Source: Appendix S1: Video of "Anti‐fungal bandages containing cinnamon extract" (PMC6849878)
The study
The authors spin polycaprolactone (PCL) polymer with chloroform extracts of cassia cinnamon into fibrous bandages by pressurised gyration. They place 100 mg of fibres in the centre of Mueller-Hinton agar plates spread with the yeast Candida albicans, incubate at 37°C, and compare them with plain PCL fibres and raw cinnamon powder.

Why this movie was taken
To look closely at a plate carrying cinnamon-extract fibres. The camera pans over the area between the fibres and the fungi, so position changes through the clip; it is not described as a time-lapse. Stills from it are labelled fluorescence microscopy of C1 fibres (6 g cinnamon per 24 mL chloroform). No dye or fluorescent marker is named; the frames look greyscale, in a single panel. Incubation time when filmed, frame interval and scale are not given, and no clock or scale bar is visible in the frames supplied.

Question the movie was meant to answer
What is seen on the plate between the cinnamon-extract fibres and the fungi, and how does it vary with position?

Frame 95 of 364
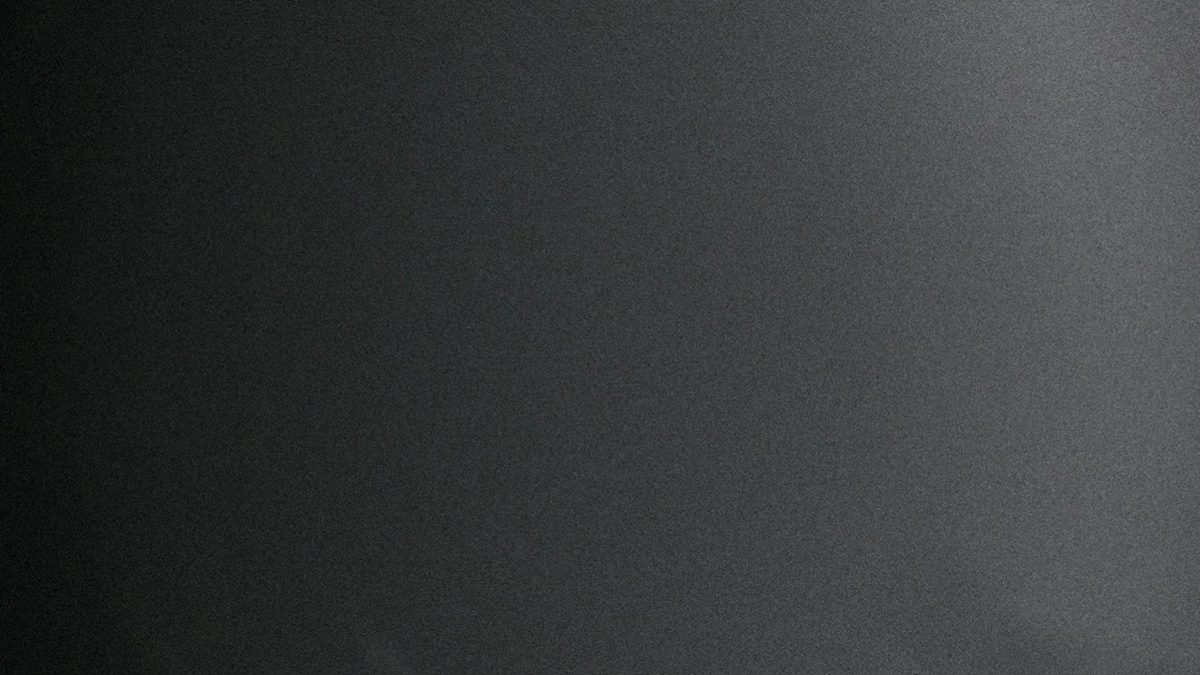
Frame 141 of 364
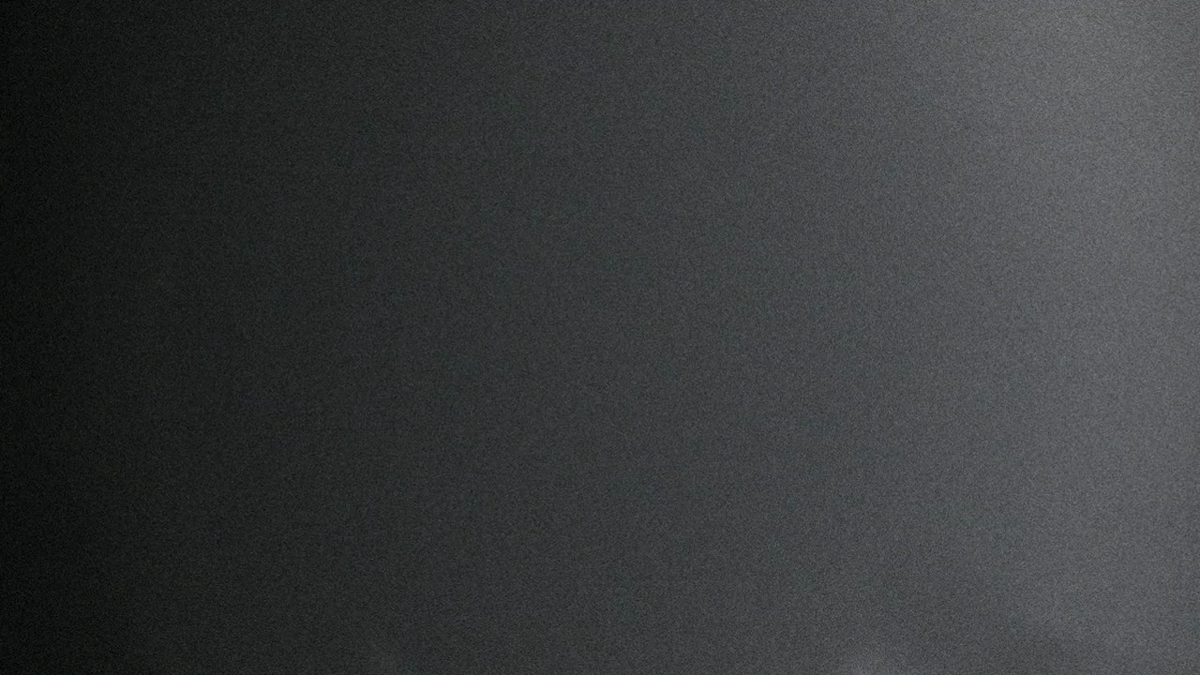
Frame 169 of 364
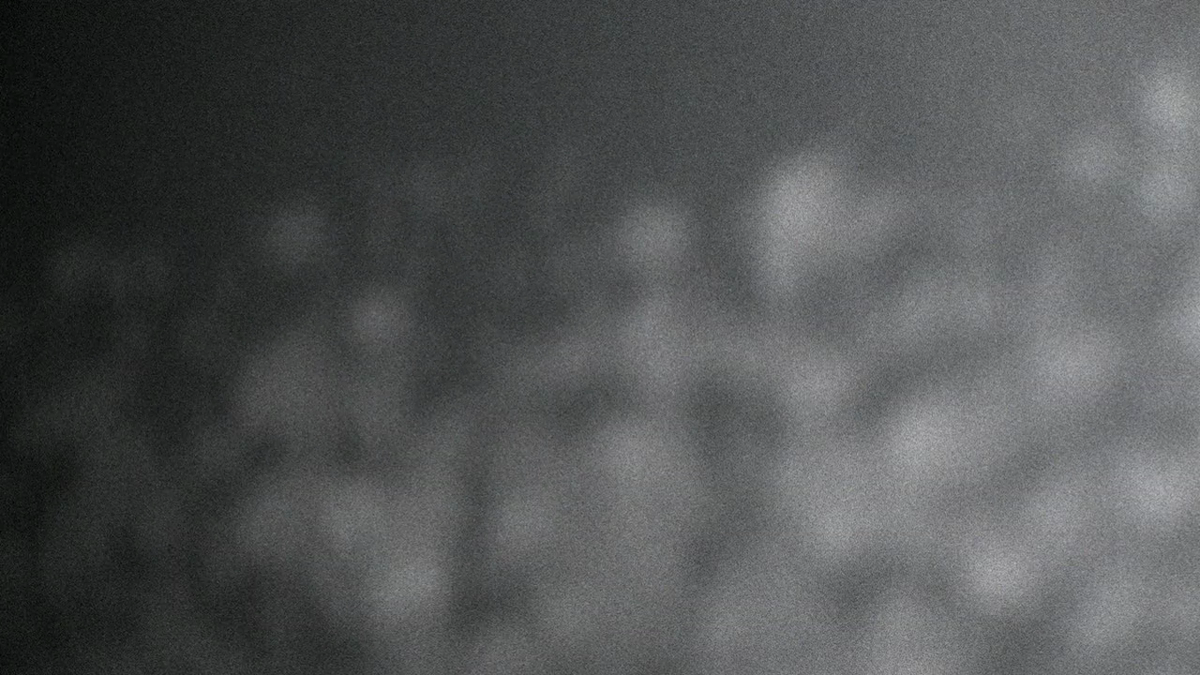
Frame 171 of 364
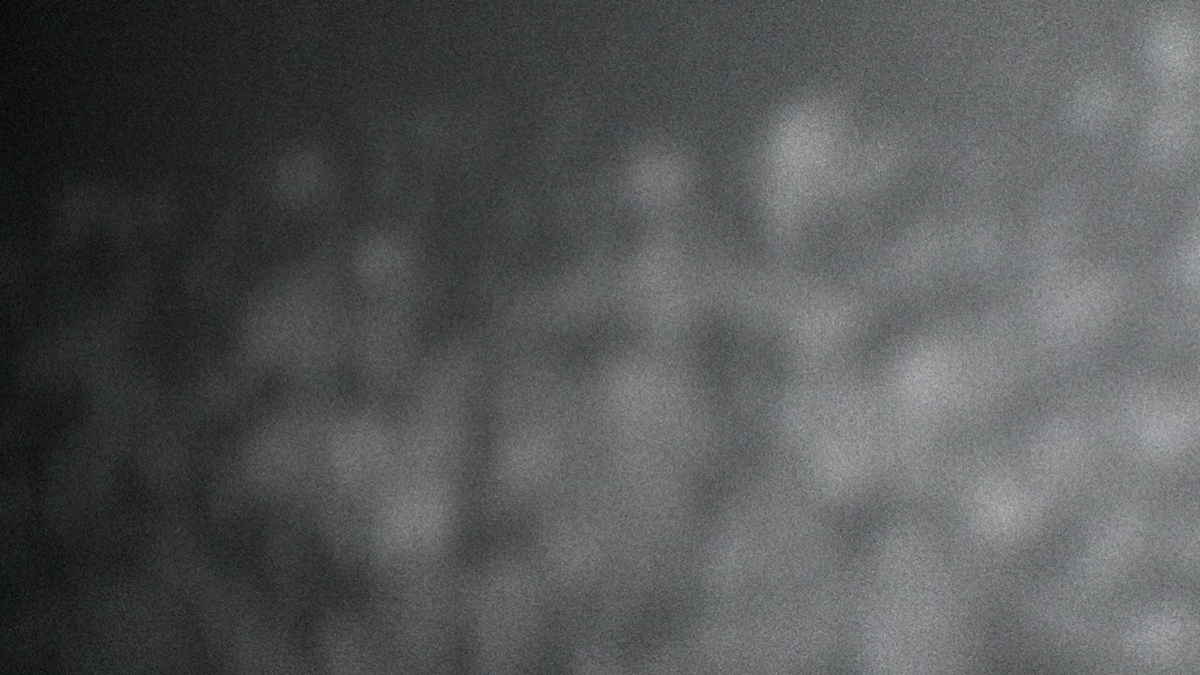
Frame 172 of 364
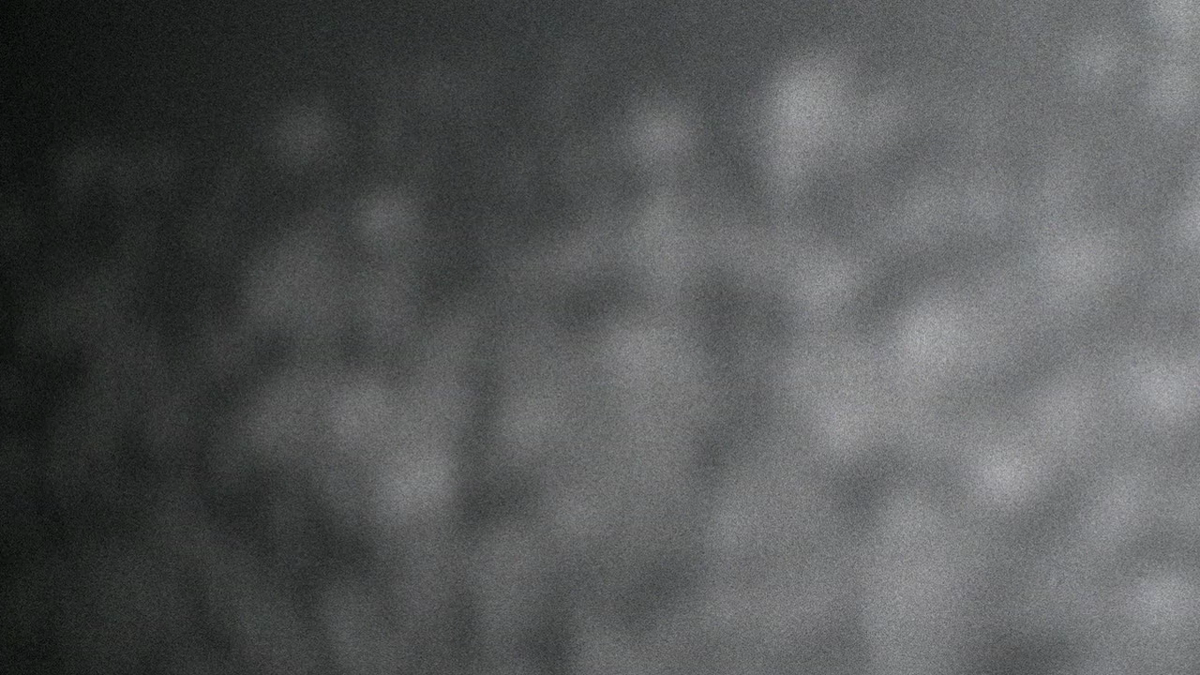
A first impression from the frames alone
The 'clear' zone was filmed out of focus for small growth, so it could hide microcolonies like those at the margin. Seen: in frames 166-218 the gaps at the growth margin look empty or smoothly shaded. As focus improves in frames 239-281, the same unmoved gaps prove to hold many tiny separate lumps. The empty strip was crossed before this refocus, with only blurred objects in view. Inference: the strip excludes a dense layer of large lumps, but not scattered tiny ones or single arrested cells. This goes beyond the notes' caveat about single cells. It matters because a zone with stalled microcolonies means slowed growth, while a truly bare zone means arrest or killing.

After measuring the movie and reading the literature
Blurred "clear" zone: mostly bare, not fully tested
The supposedly bare agar around the cinnamon bandage was probably filmed out of focus, yet a blur test shows that most yeast lumps of the size seen at its edge would still have registered, so such lumps are really scarce there, while the tiniest clumps and single cells cannot be judged.

Two tests that would settle this cannot be run: focus inside the empty strip cannot be measured, and viability was never tested. Everything below rests on one pan across one strip, without a control movie.

The paper says Candida 'failed to survive' between fibres and growth, citing stills from this clip. The reader asked whether the strip only looks bare because it was out of focus.

The optical part is right. The lowest fibres are sharp as the mat leaves the view; the growth edge then arrives blurred by a disk of about 22-26 px radius. With the stage still, the operator later brings it into focus. Gaps that looked smoothly shaded then hold 37 small lumps, whose local contrast had nearly vanished before refocusing. That the strip shared this blur is inferred.

The biological inference is mostly too strong. At the margin, lumps vanish partly because neighbours' blurred light overlaps; on plain agar it would not. I inserted blurred copies of those lumps into the actual strip frames and stacked along the pan: 62 of 69 were recovered at a blur of 26 px and 57 of 72 at 40 px. Size decides: 56 of 56 copies of 13 px or more were found at the milder blur, but only 6 of 13 smaller ones; at 40 px, 2 of 12. An isolated blob ahead of the margin, over 50 times noise, shows the method sees real objects. In the strip, off the diagonal band, at most 11 bright candidates stand where margin density predicts about 189 lumps. Margin-like lumps are therefore scarce there, no more than about 7% of margin density, if blur was 26-40 px. Smaller clumps and single cells are untested, so the reader's caution survives for those.

The strip is not blank. Faint structure travels with the stage (odd/even frames correlate at 0.76, reversed pan 0.09). Part is a broad diagonal band. The rest are weak spots, wider than the fitted blur predicts, with dark peaks as common as bright ones at low threshold, though bright lead 11 to 5 at the highest. Agar relief or debris is likeliest; arrested clumps are possible but unidentified.

The paper mentions neither the focus change nor viability; Figure 5A sets a pre-refocus empty panel beside sharp growth. That clear zones can conceal survivors is known from disk assays. What is new is only this clip's detection limit: 'little growth like the margin' is supported, 'cells failed to survive' is not shown. An in-focus scan and replating of agar from the strip would decide.

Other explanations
1. The reader's version: the strip could hide scattered margin-like tiny lumps. Holds for lumps under about 13 px (7 of 13 missed at R=26, 10 of 12 at R=40); fails for larger ones (56 of 56 recovered at R=26, 55 of 60 at R=40). About 10% that an appreciable layer of 13 px or larger lumps was missed; a layer of smaller clumps or single cells cannot be judged.
2. The faint stage-locked features are agar relief, reflected light, condensation or debris: about 75% for most of them. For: a long light/dark diagonal band moves with them; bright and dark peaks are equal at 0.25 (17 each) and dark exceed bright at 0.2 (34 against 26), though high-pass filtering adds dark lobes. Against: at 0.3 bright outnumber dark 11 to 5, and skew is 0.81 near the mat. No test here identifies them.
3. The faint features are arrested microcolonies or clumps: about 10%. For: some bright and discrete, as bright as 8-10 px lumps at R=26. Against: wider than predicted, present near the mat as well as near the margin, and not identified.
4. Sensor or compression pattern: rejected, since the texture moves in the pan direction at 15-21 px per frame and is lost with reversed pan.
5. The pan stood still in the strip, so one field was seen: rejected for frames 63-130; it does pause at about 131-141.

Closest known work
Nearest, opened by passages: PMC5286521, TDtest. Same: an apparently clear disk zone can hold survivors that the standard assay does not detect. Differs: bacteria and antibiotics, hidden by nutrient depletion, not defocus. PMC13689009 (opened by passages): C. albicans growth inside the fluconazole zone at 48 h quantified as tolerance. Same: species and assay. Differs: azole, plate photographs. PMC9501437 (opened by passages): clove-oil PCL fibres by pressurised gyration, zones measured from plate images; the passages returned show no microscopy of the zone. PMC6099571 (not opened, search abstract only): cassia oil both fungistatic and fungicidal to C. albicans. Left as new: only the detection limit of this one clip and its faint unidentified texture; six searches found no paper on either.

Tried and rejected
A fixed-threshold segmentation found only 14 small margin lumps; replaced by local contrast, 37. One blur fit returned no output and was rerun; one registration script failed and was replaced. First velocity estimates were dominated by static pattern and slow bands; subtracting a local temporal median fixed this. Peak counts including the diagonal band were dropped for off-band counts; the band itself is not assessed. Positive-control tracking at frame 156 jumped to the growth margin and is ignored. My earlier linear estimate (92% at R=26, 73% at R=40) is superseded by the full injection (62/69, 57/72), which allowed lumps to move up to 40 px sideways and used round copies; the margin brightness was kept.

